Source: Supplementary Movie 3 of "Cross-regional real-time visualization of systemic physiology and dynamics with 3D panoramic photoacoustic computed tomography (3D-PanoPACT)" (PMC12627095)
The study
The authors build a photoacoustic scanner (laser pulses in, ultrasound detected by a 1024-element hemispherical array) and test it on liver, brain and whole body of living, anaesthetised mice.

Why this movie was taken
It tests whether the system can follow fast blood-oxygen changes in the brain. Adult nude mice, part of the parietal bone removed and scalp sutured, were kept under light isoflurane. Electrical pulses were given to one forelimb for 10 s; recording began 2 s before the pulses and ran to 30 s after their onset. No dye: haemoglobin is imaged at 800 and 1064 nm, 10 volumes per second. Grey: brain vessel anatomy. Red to yellow: change in oxyhaemoglobin saturation (sO2, % of baseline; bar starts at 0, top value hard to read), computed for voxels whose sO2 time course matches a model response. Red arrow: X-axis. A title card announces part I, right forelimb; a left-forelimb part presumably follows. Playback speed and any clock are unsure.

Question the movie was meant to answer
Does brain sO2 change with forelimb stimulation, where, and when?

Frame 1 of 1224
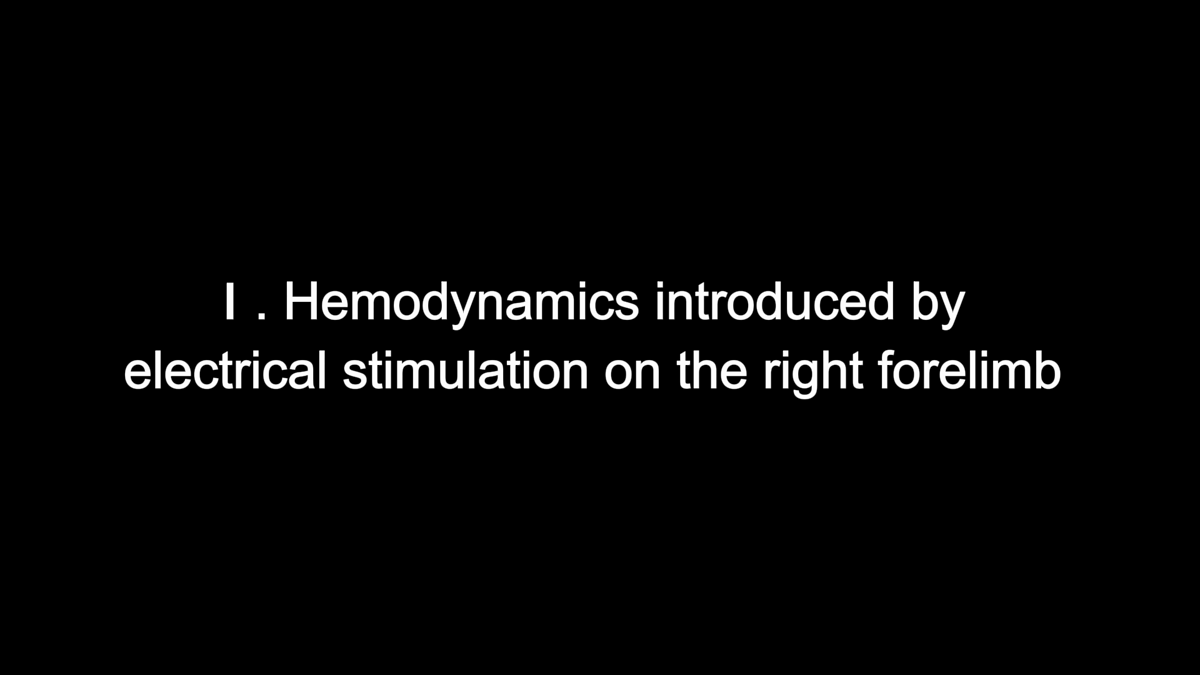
The system is the neurovascular unit of a living mouse brain: neurons, astrocytes, and the arterioles, capillaries and veins that supply them. Pulses to the right forelimb should excite sensory fibres, whose signals climb through the dorsal column nuclei, cross the midline in the brainstem, and reach the left somatosensory cortex via the thalamus. In other rodent work, active neurons and interneurons there, with astrocytes and endothelium, release or relay dilators such as nitric oxide and prostaglandins. Smooth muscle and pericytes relax, and within a second or two inflow rises more than oxygen use does, so haemoglobin in local capillaries and draining veins becomes more oxygenated. The experiment probes this surplus through haemoglobin's own absorption, so it reads blood oxygenation, not neuronal firing. Light isoflurane matters, because the anaesthetic dilates vessels and damps cortical responses.

The simplest prediction is a left-sided rise building over seconds and fading after the 10 s train; a bilateral rise could instead reflect callosal signalling, arousal or a systemic blood pressure change. Only voxels that fit a model response are mapped, so dips or unusual time courses may be missed.

The brain's present state is unknown: this frame is only the title announcing right forelimb stimulation, with no vessels or sO2 signal yet.

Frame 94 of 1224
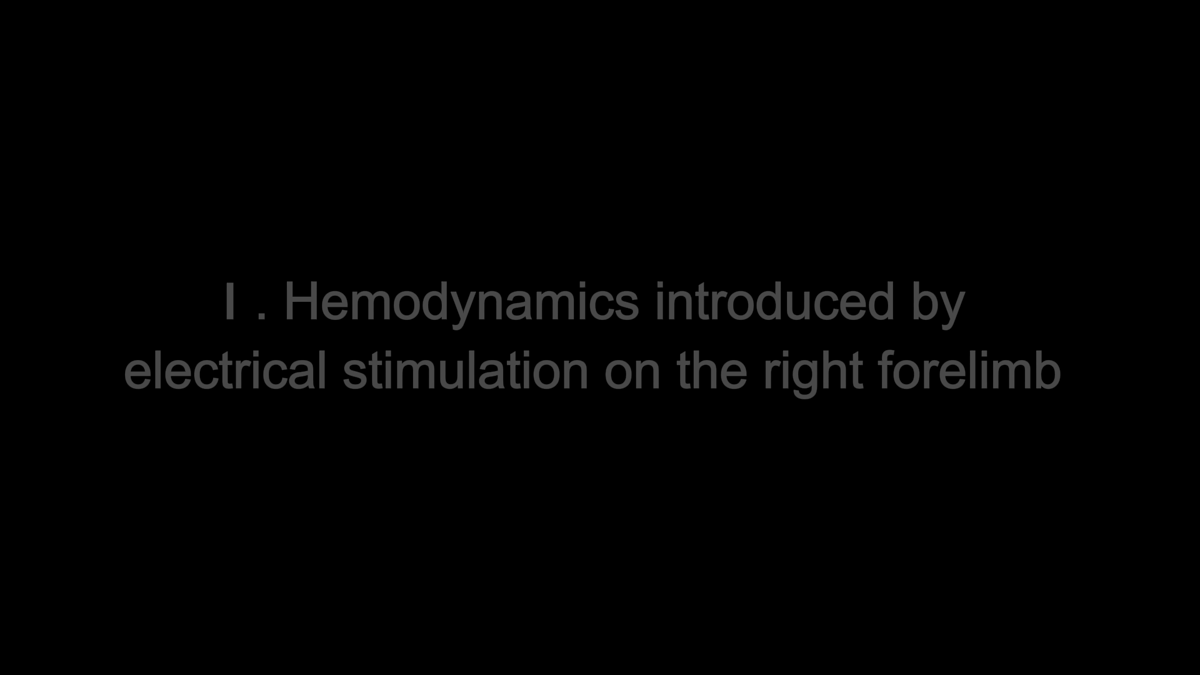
The brain's vessels and their oxygenation are still unseen: only the title naming right forelimb stimulation is present, now fading out, so nothing here bears on whether the cortex responded. These frames precede the data and should not be counted as baseline or as response time; the physiological clock starts only when the vessels appear.

The recording itself opens with about 2 s before the pulses, and that short stretch is the reference for every later sO2 change. Under light isoflurane, cerebral blood oxygenation is probably not flat even at rest, because in other rodent work arterioles show slow spontaneous diameter swings, around 0.1 Hz, and breathing adds faster ones. Two seconds covers only part of one slow swing, so a convincing evoked rise should be larger than such drift and tied to the pulses in time.

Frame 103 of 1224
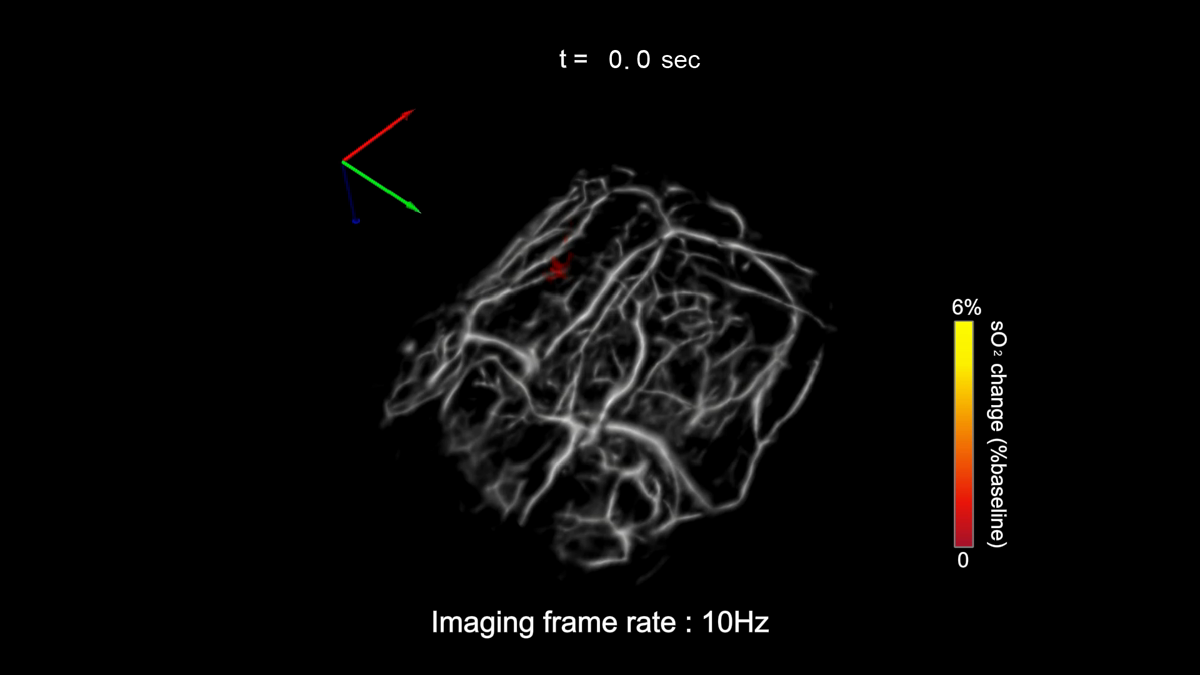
The brain is at, or very near, its resting state: haemoglobin outlines the vascular tree as the clock reads 0.0 s, and only one small patch of voxels carries sO2 signal, near the bottom of a scale that tops out at 6%. The brain is probably seen from above at an angle, with the X-axis pointing tailward. The superior sagittal sinus then runs along the midline from the rostral confluence, where thick rostral rhinal veins leave it, back to the caudal confluence, where the transverse sinuses diverge (mouse anatomy in PMC10944460). The patch lies between the two confluences, lateral to the midline in one cerebral hemisphere, a plausible site for forelimb cortex. Which hemisphere is less sure: taken at face value it is the right, on the stimulated side, but the display may be mirrored and nothing labels the sides.

It should not be read as a response yet. Arterioles typically need about half a second or more to dilate, so even if zero marks pulse onset rather than recording start, this is too early. Because voxels were selected by their whole time course, the patch probably marks tissue that responds later, now showing near-baseline oxygenation or slow spontaneous drift.

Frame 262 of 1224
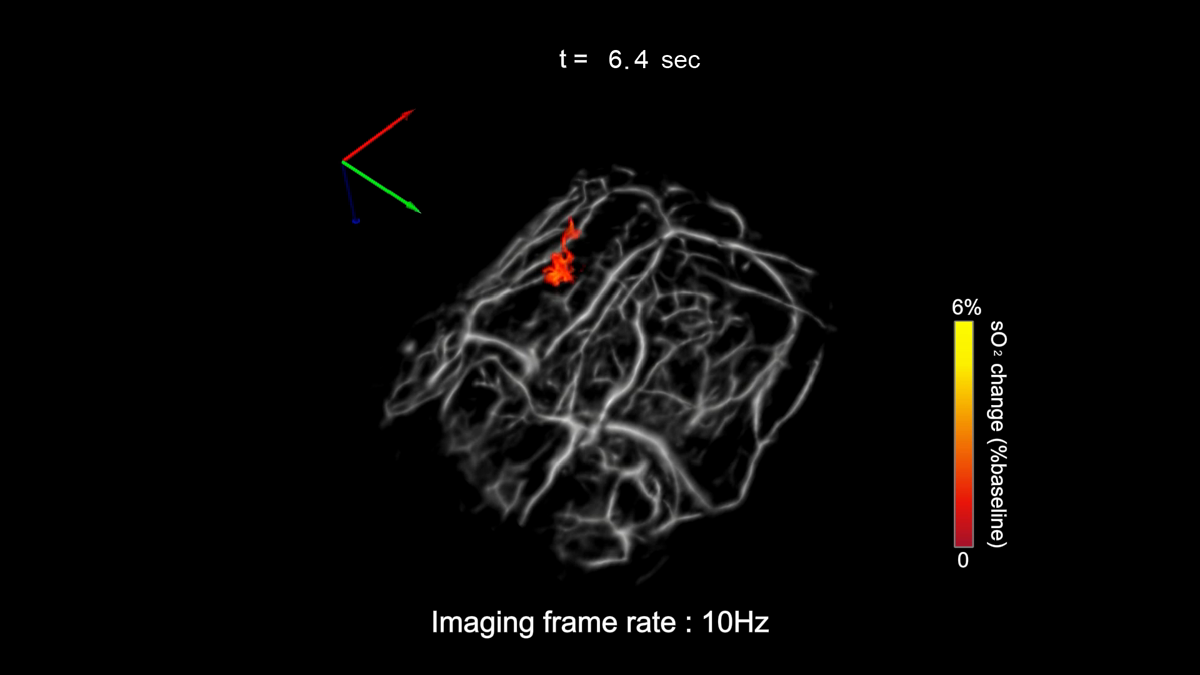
The cortex under the patch is now in functional hyperaemia: its blood gained oxygen after a flat start, staying near baseline through 2.2 s, brightening briefly near 2.8 s, rising for good by about 4.1 s, and holding roughly 2–3% by the colour scale from about 4.8 to 6.0 s. If the clock starts with the recording, pulses began at 2 s, so the sustained rise appears within about 2 s of onset, a delay that fits arteriolar dilation outpacing local oxygen use. The flat first 2 s support the earlier reading of the patch as later-responding tissue. By 6.4 s the gain has eased, although the territory is still large.

The territory has two parts, a compact clump and a strand running tailward from it, and both gain oxygen together. They join in some volumes, as at 4.5 and 6.4 s, and part again in the next, so the joining is probably measurement noise near the detection limit. It does not show dilation or oxygen-rich blood spreading along a vessel.

No mapped rise appears in the opposite hemisphere, which favours a one-sided sensory response over a blood pressure effect, although voxel selection could hide poorly fitting responses.

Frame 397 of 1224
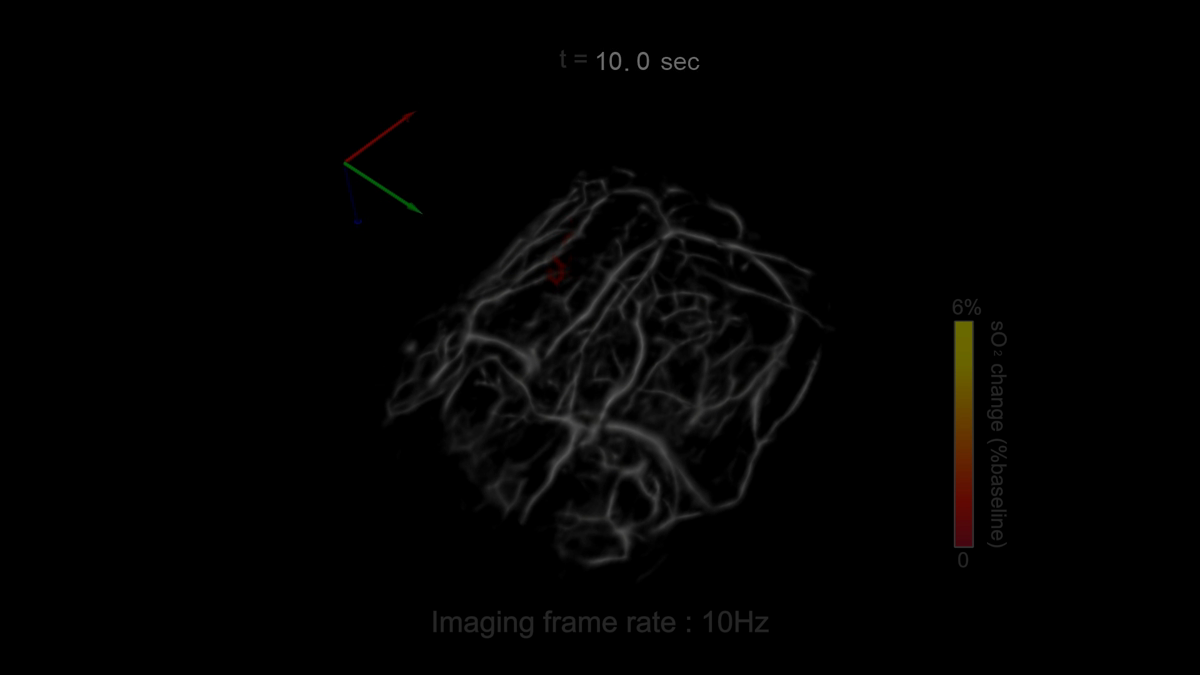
The cortex loses most of its extra oxygenation well before the clock stops: the mapped sO2 gain falls from 6.4 s, drops below half its peak soon after 7 s, and from about 8 s stays close to the level it had before the rise, with only single-volume flickers upward. The easing seen by 6.4 s was probably the start of this decline.

If pulses began at 2 s, they should last to 12 s, so the hyperaemia is waning during stimulation. Adapting thalamocortical input, recruited inhibition, or arterioles partly reconstricting could each do this; spontaneous vasomotion could add to it, and the single trace shown cannot separate them. If the displayed clock is not aligned to the pulses, the fall could instead be recovery.

In the last volume, at 10.0 s, the patch looks like a weak ring, but it has other shapes a few tenths of a second earlier, so the ring says nothing reliable about oxygen use at its centre. The opposite hemisphere still shows no mapped rise. The clock stops at 10.0 s, that volume is held, and the final dimming is an editing fade, so later recovery goes unseen.

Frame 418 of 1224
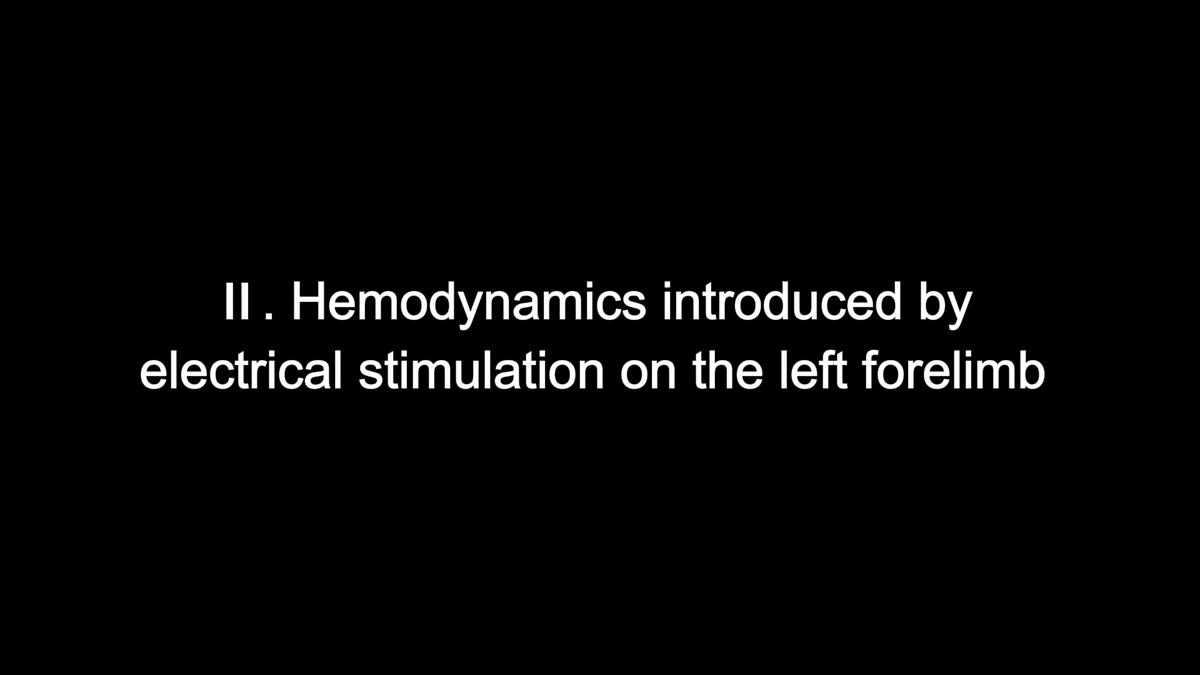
The brain is out of view, so nothing more can be learned about the right-forelimb response, and the system's state before the left-forelimb test is unknown; only the title announcing it is present.

This second stimulus tests the crossed-pathway reading. Left forelimb afferents should cross in the brainstem and drive the somatosensory cortex opposite to that engaged by the right forelimb, so sO2 should rise in the hemisphere that showed no mapped gain before, at a roughly mirrored lateral site. If the original patch rises again instead, its vessels may simply be prone to spontaneous or arousal-driven swings; a rise on both sides would suggest callosal or systemic effects. Voxel selection still limits what a silent hemisphere can prove.

Timing is a second test. If the gain again fades by about 7 s on the clock, adaptation or a clock offset becomes likelier than a chance vasomotion swing. Size is a weaker guide, since anaesthetic depth may differ between trials.

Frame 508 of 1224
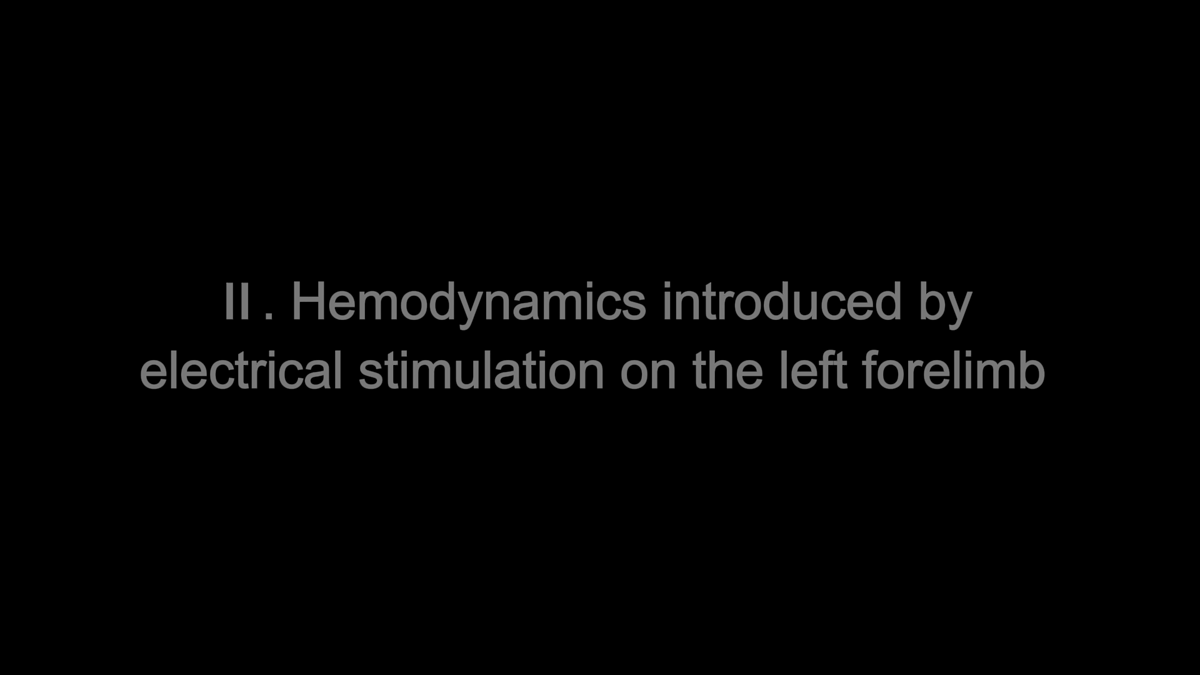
The brain remains out of view, with only the left-forelimb title fading, so the state of the cortex is still unknown and this stretch counts as neither rest nor response.

One thing to settle before the vessels return is what this trial's zero will mean. Each sO2 change is given relative to baseline, presumably the trial's own pre-stimulus period. If arterioles were still dilated from earlier stimulation, or if deeper isoflurane had raised resting venous oxygenation, the cortex would have less room to gain oxygen, and an equally strong neuronal response could look smaller. In other rodent work, evoked oxygenation can also dip below baseline for tens of seconds after a stimulus, which would bias the next trial the other way. The interval between the two trials is not shown, so side and onset time will be safer evidence than amplitude.

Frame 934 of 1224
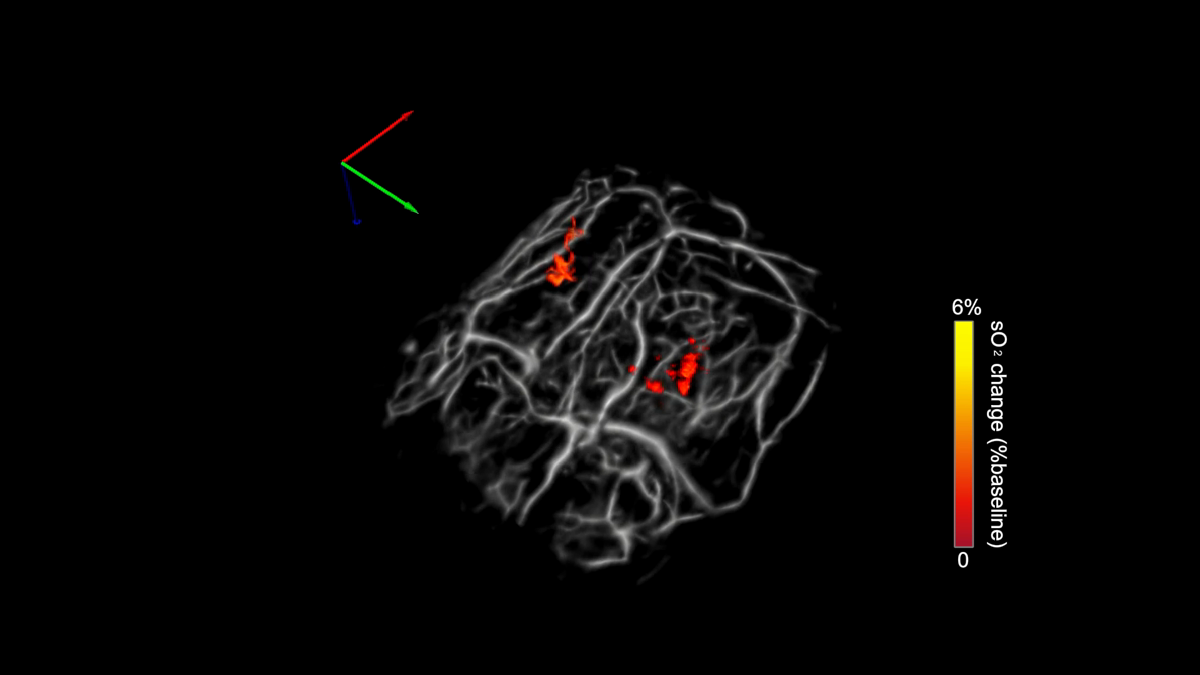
The other hemisphere's cortex responds when the left forelimb is pulsed. A cluster of spots across the midline from the first territory starts near baseline, flickers up briefly between 1 and 2 s, rises to a sustained gain from about 3.3 s, and reaches roughly 2–3% in its strongest parts at about 5 s. The gain drops below half by about 7 s and is back to its starting level by 9–10 s. The first territory shows no mapped gain here, just as this one showed none before. That switch fits separate, crossed sensory inputs and argues against one spontaneously unstable patch or a whole-body pressure change, although voxels that fitted the model poorly would not be shown.

The course resembles the first trial's, again fading before 12 s, so a chance vasomotion swing is less likely; adaptation or a clock offset both remain. The agreement is partly built in, because all voxels were chosen to match a model response. The early flicker would precede pulses starting at 2 s, so it is probably resting drift or noise.

A title then announces the responsive brain regions, and both gains appear together without a clock: a summary of the two trials, not a bilateral response. The right-forelimb territory is stronger, its strongest tenth near 2.5% against about 1.6%. Vein layout, anaesthetic depth or response strength could explain that.

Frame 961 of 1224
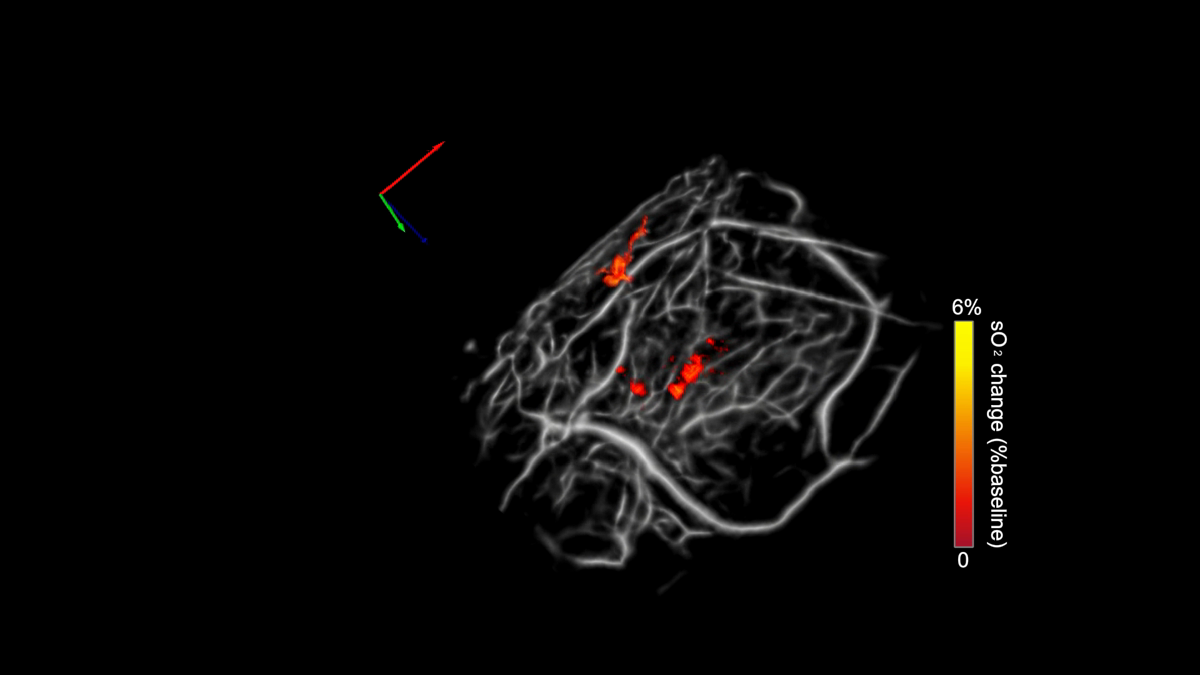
The cortex shows no measurable change in oxygenation here. Both mapped gains keep their general extent and strength while the brain is turned, as expected of a summary of both responses rather than hyperaemia still unfolding.

The new angle does tell us something about the responding tissue. Both patches move with the surrounding vessels, so each belongs to a fixed vascular territory. The left-forelimb gain stays split from the turned view, and its main clump now looks like two neighbouring lobes, so the gaps are not just an effect of one viewing direction. Separate capillary beds or venules draining one active cortical area could produce this, but so could voxel selection dropping weakly fitting tissue between them.

The right-forelimb gain remains the stronger of the two from this angle, so that difference is not produced by one direction of view. Its strand still runs tailward from the clump, but whether it is a vein or a dilating arteriole remains unresolved.

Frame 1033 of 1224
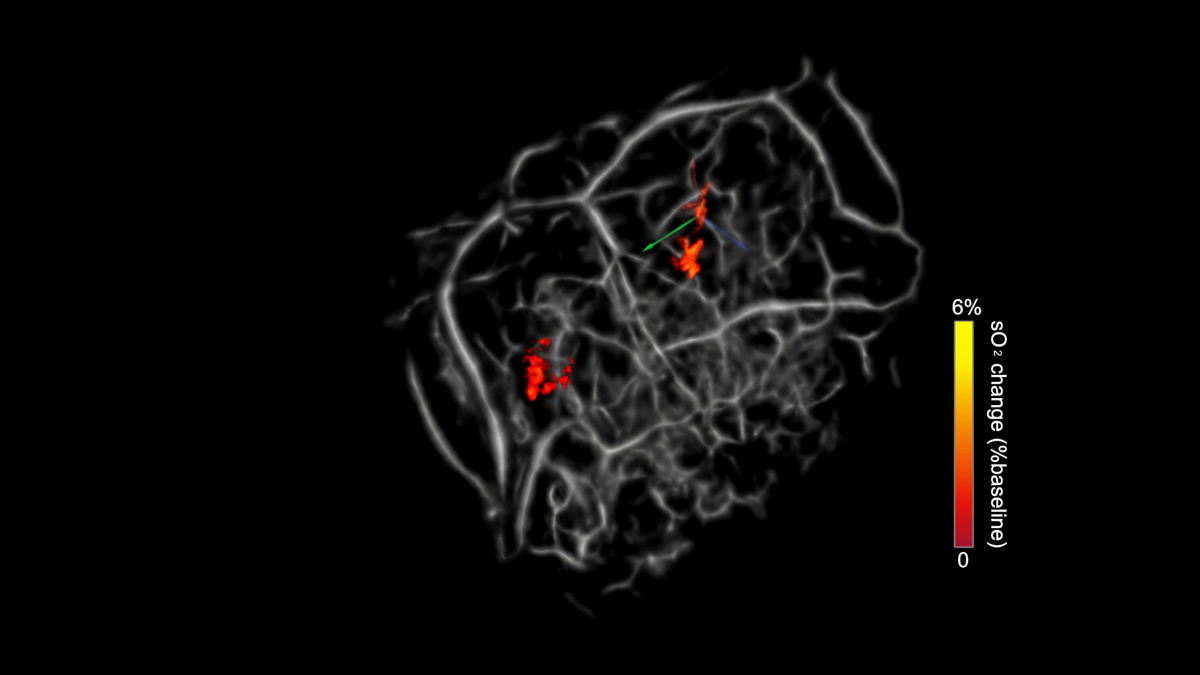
The cortex shows no new oxygenation response: both gains hold a similar strength and stay in place among the vessels as the brain turns, so this is still a fixed summary of the two trials.

The turn, which has brought the underside of the brain toward us, helps locate the hyperaemia. As large surface trunks slide past the patches, neither patch follows one, and the main sinuses carry no mapped gain. The extra oxygen therefore probably sits in capillaries, venules and small veins of the active cortex. Once their outflow reaches a sinus, it would be diluted by blood from unstimulated tissue, although voxel selection could also hide a weak rise there.

The right-forelimb gain now separates into a compact clump and a thinner, broken strand, so part of their apparent continuity may come from overlap along the line of sight. The left-forelimb gain also remains fragmented.

